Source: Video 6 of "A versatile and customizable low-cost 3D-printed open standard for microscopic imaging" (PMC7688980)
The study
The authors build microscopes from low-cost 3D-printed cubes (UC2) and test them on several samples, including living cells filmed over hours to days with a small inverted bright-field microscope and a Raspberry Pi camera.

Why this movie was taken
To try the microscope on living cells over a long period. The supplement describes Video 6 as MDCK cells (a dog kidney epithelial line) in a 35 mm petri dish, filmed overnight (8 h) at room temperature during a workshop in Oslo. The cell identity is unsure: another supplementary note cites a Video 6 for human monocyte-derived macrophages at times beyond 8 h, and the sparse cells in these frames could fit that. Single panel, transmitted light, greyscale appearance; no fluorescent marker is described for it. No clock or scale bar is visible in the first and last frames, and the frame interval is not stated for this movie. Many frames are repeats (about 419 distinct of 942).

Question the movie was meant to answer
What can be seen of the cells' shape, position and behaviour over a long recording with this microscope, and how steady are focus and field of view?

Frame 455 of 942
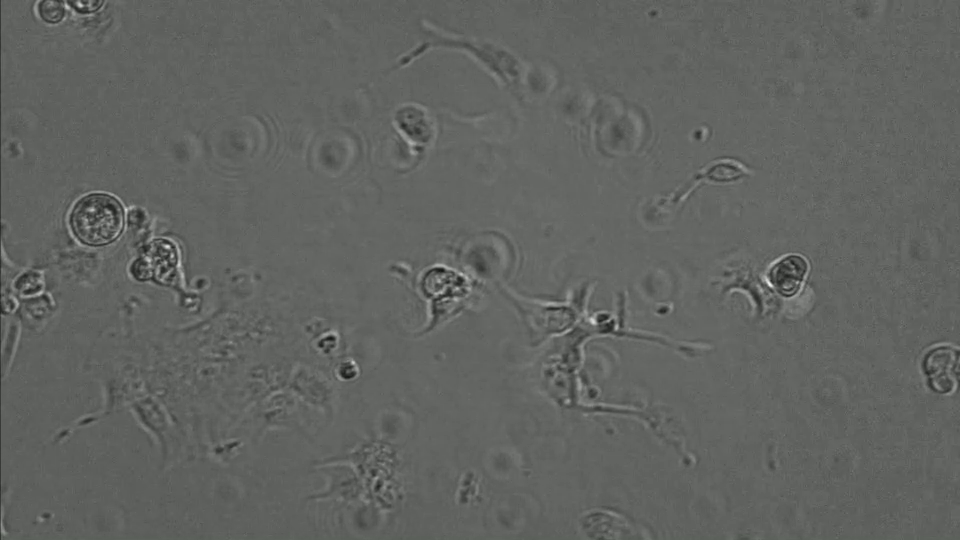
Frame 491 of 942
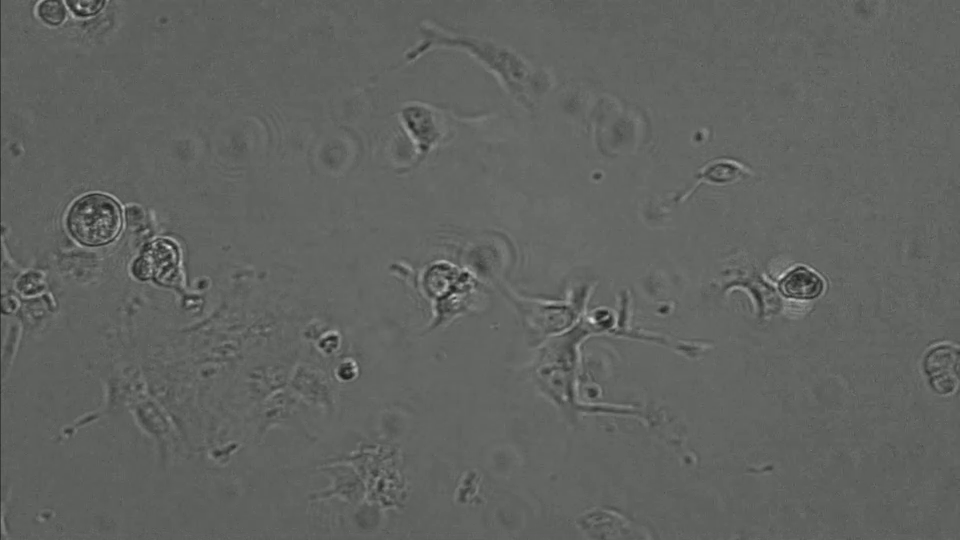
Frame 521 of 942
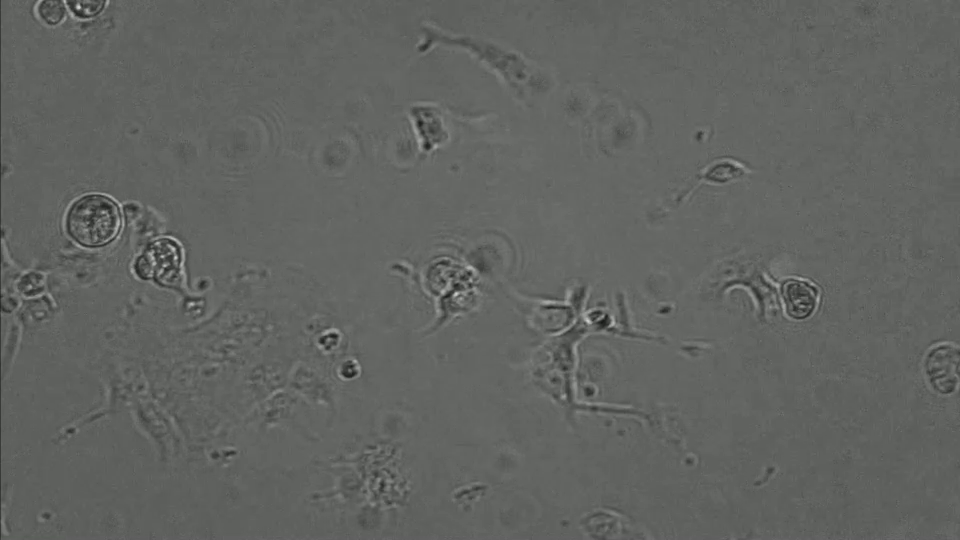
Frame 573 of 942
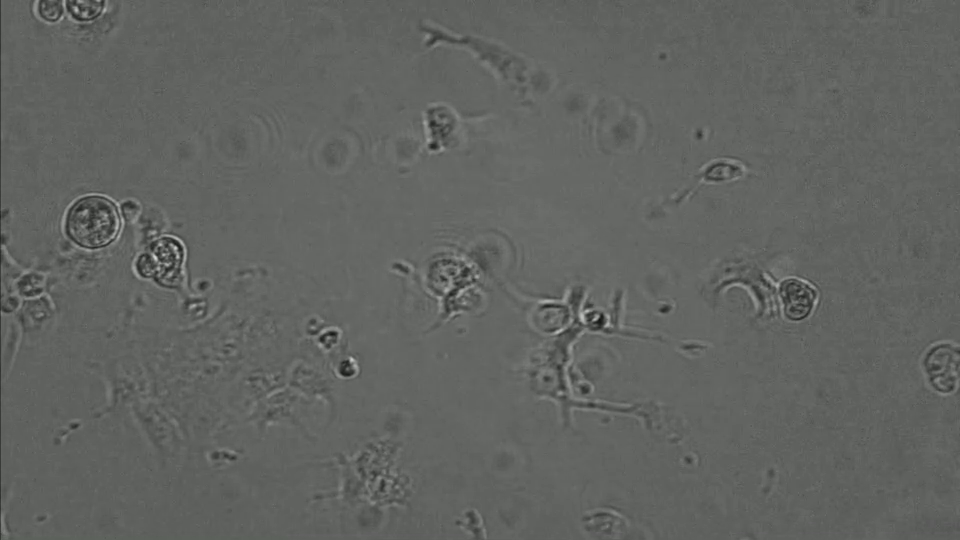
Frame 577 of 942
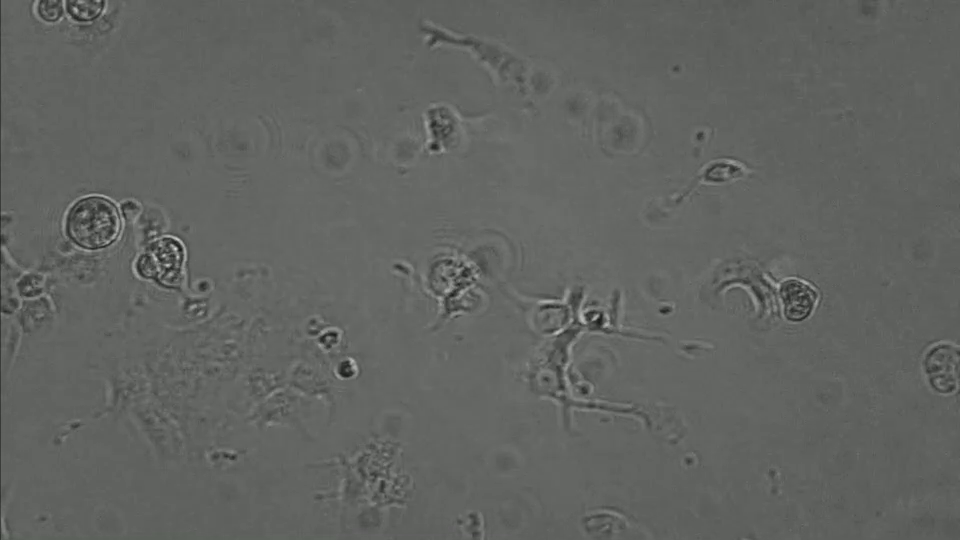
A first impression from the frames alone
Several cells leave or form small beads on thin trailing fibres. Seen: the corner of the vacuolated cell becomes a separate short rod and, by about 653, a compact dark bead that stays behind as the body moves away. The crawling cell leaves fixed spots at former corners. The lower-left forked cell's long process breaks up into dots, one of which remains to the end. The upper spindle cell's rear process ends in a bead. Established: migrating cells can leave vesicles called migrasomes on retraction fibres, and membrane tubes under tension can pearl. Inference: these remnants may be migrasome-like vesicles or pearled membrane rather than unrelated debris. The upper spindle bead later draws inward, so the beads may not all have one origin. Without a scale bar, size cannot be used to decide.

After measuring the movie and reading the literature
Retracting cell arms form beads; some reeled in
In one room-temperature film of dog kidney cells, six small dark beads or spots were followed on or beside four cells: three, on two cells, moved clearly back toward their cell, and none was shown to be cast off.

What cannot be tested comes first. The film has no membrane dye, no migrasome marker and no warm control, so it cannot show what the beads are made of or why they form.

It shows sparse cells that its title card calls MDCK cells at room temperature. The first reader saw dark beads on or behind several cells and suggested migrasomes or pearled membrane. I followed six beads or spots on or beside four cells. Three, on two cells, moved clearly toward their cell; one stayed put; two shifted too little to judge. None was shown to detach.

The upper spindle cell is the clearest. Its upper arm is thin and bright until about frame 500, is a continuous dark rod by 653, and shows a gap between tip piece and shaft by 677. The tip piece rounds from 19 px to about 9 px long and darkens while control patches stay steady, so focus does not explain it. Its area falls, so it rounds rather than demonstrably swells. It then moves about 16 px inward. An earlier bead on the cell's lower arm moved about 61 px and was absorbed.

The forked cell's process breaks into dots. One slides about 40 px inward; another remains at the old tip to the end and is not reeled in. The crawling cell leaves one faint spot where the dish was blank, later the end of a thin tail joined to the cell.

The vacuolated cell was misread. Its 'bead' is already a bright streak in the first real frame, apart from the body. It turns dark around a focus step at 377, then shortens and lengthens again. Its origin is open.

The best reading, for the spindle and forked cells only, is ordinary retraction of anchored processes that round up as they shorten. Pearling is plausible for the forked process; published swellings can move along membrane tubes. Material flow, tension and cooling are inferences. Migrasomes are given as 0.5-3 um; the spindle bead is 0.2-0.3 of a rounded cell's diameter, comes from a thick arm and is retrieved, so it fits poorly. The two small, nearly fixed spots could be migrasomes. An unchanged dark tip on another process shows that a dark tip alone proves nothing.

The paper passages and figures examined do not report it. Coarse samples of two macrophage movies show no clear case but are not a fair test. What is new is one instance of a known kind of event.

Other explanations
Migrasomes on retraction fibres, about 15-20% for at least one spot. For: the fixed forked-cell tip and the crawling-cell spot are small, at the tip of a trailing fibre, and stay nearly put. Against: the spindle bead comes from a thick arm and is retrieved; with a borrowed, unverified scale (about 0.57 um/px from a macrophage movie) it is about 4-5 um, above the 0.5-3 um in PMC11103717. The deciding test (TSPAN4 or membrane label) cannot be run.
Debris or an older remnant, about 50% for the vacuolated-cell streak, under 10% for the others. For: present from the first real frame. Against: its shape changes and it may shift slightly toward the cell. The crawling-cell site was blank beforehand.
Focus or illumination artefact, about 5% for the spindle bead: its change falls at about 531-750, when controls are steady. A real concern for the contrast flip of the vacuolated-cell streak and of the forked cell at 361-391.
Apoptotic blebbing, about 5-10%: cells are stressed and one is vacuolated, but bodies do not fragment in the frames viewed. No death marker exists.

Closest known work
Nearest opened: PMC9950420 (passages). Local swellings form on retraction fibres; a tension rise makes membrane tubes pearl, and swellings can move along the tube. Same: beads on thin cell-attached processes, some moving. Differs: labelled TSPAN4 cells and artificial tubes. What is left as new: only the instance, 3 inward-moving beads in 2 unlabelled MDCK cells at room temperature.
PMC11103717 (passages): migrasomes are 0.5-3 um vesicles at tips or crossings of retraction fibres. Same: tip position. Differs: labelled, high magnification; the largest bead here is probably bigger and is drawn back.
PMC5674152 (search entry only): migrasomes detach when fibres break; detachment is not shown here.
PMC7617726 and PMC12365025 (search entries only): reviews of the same. One MDCK-migrasome search listed no MDCK-specific paper, which does not prove absence.

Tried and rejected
Whole-frame registration to one reference gave false jumps and was replaced by short-step robust similarity fits. A first tracker used a wrong position for the vacuolated-cell bead; those numbers are not used. The lower-left debris spot itself moves about 13-15 px, so it is a contrast control only. Contrast flips at 361-391 were rejected as growth evidence because of the 377 step. A claim that the spindle bead swells was dropped because its area falls. A claim that most beads are reeled in was dropped: it is 3 of 6. Real time per frame was not assigned. Searches for cold-induced beading and for pearling in cells returned nothing relevant.

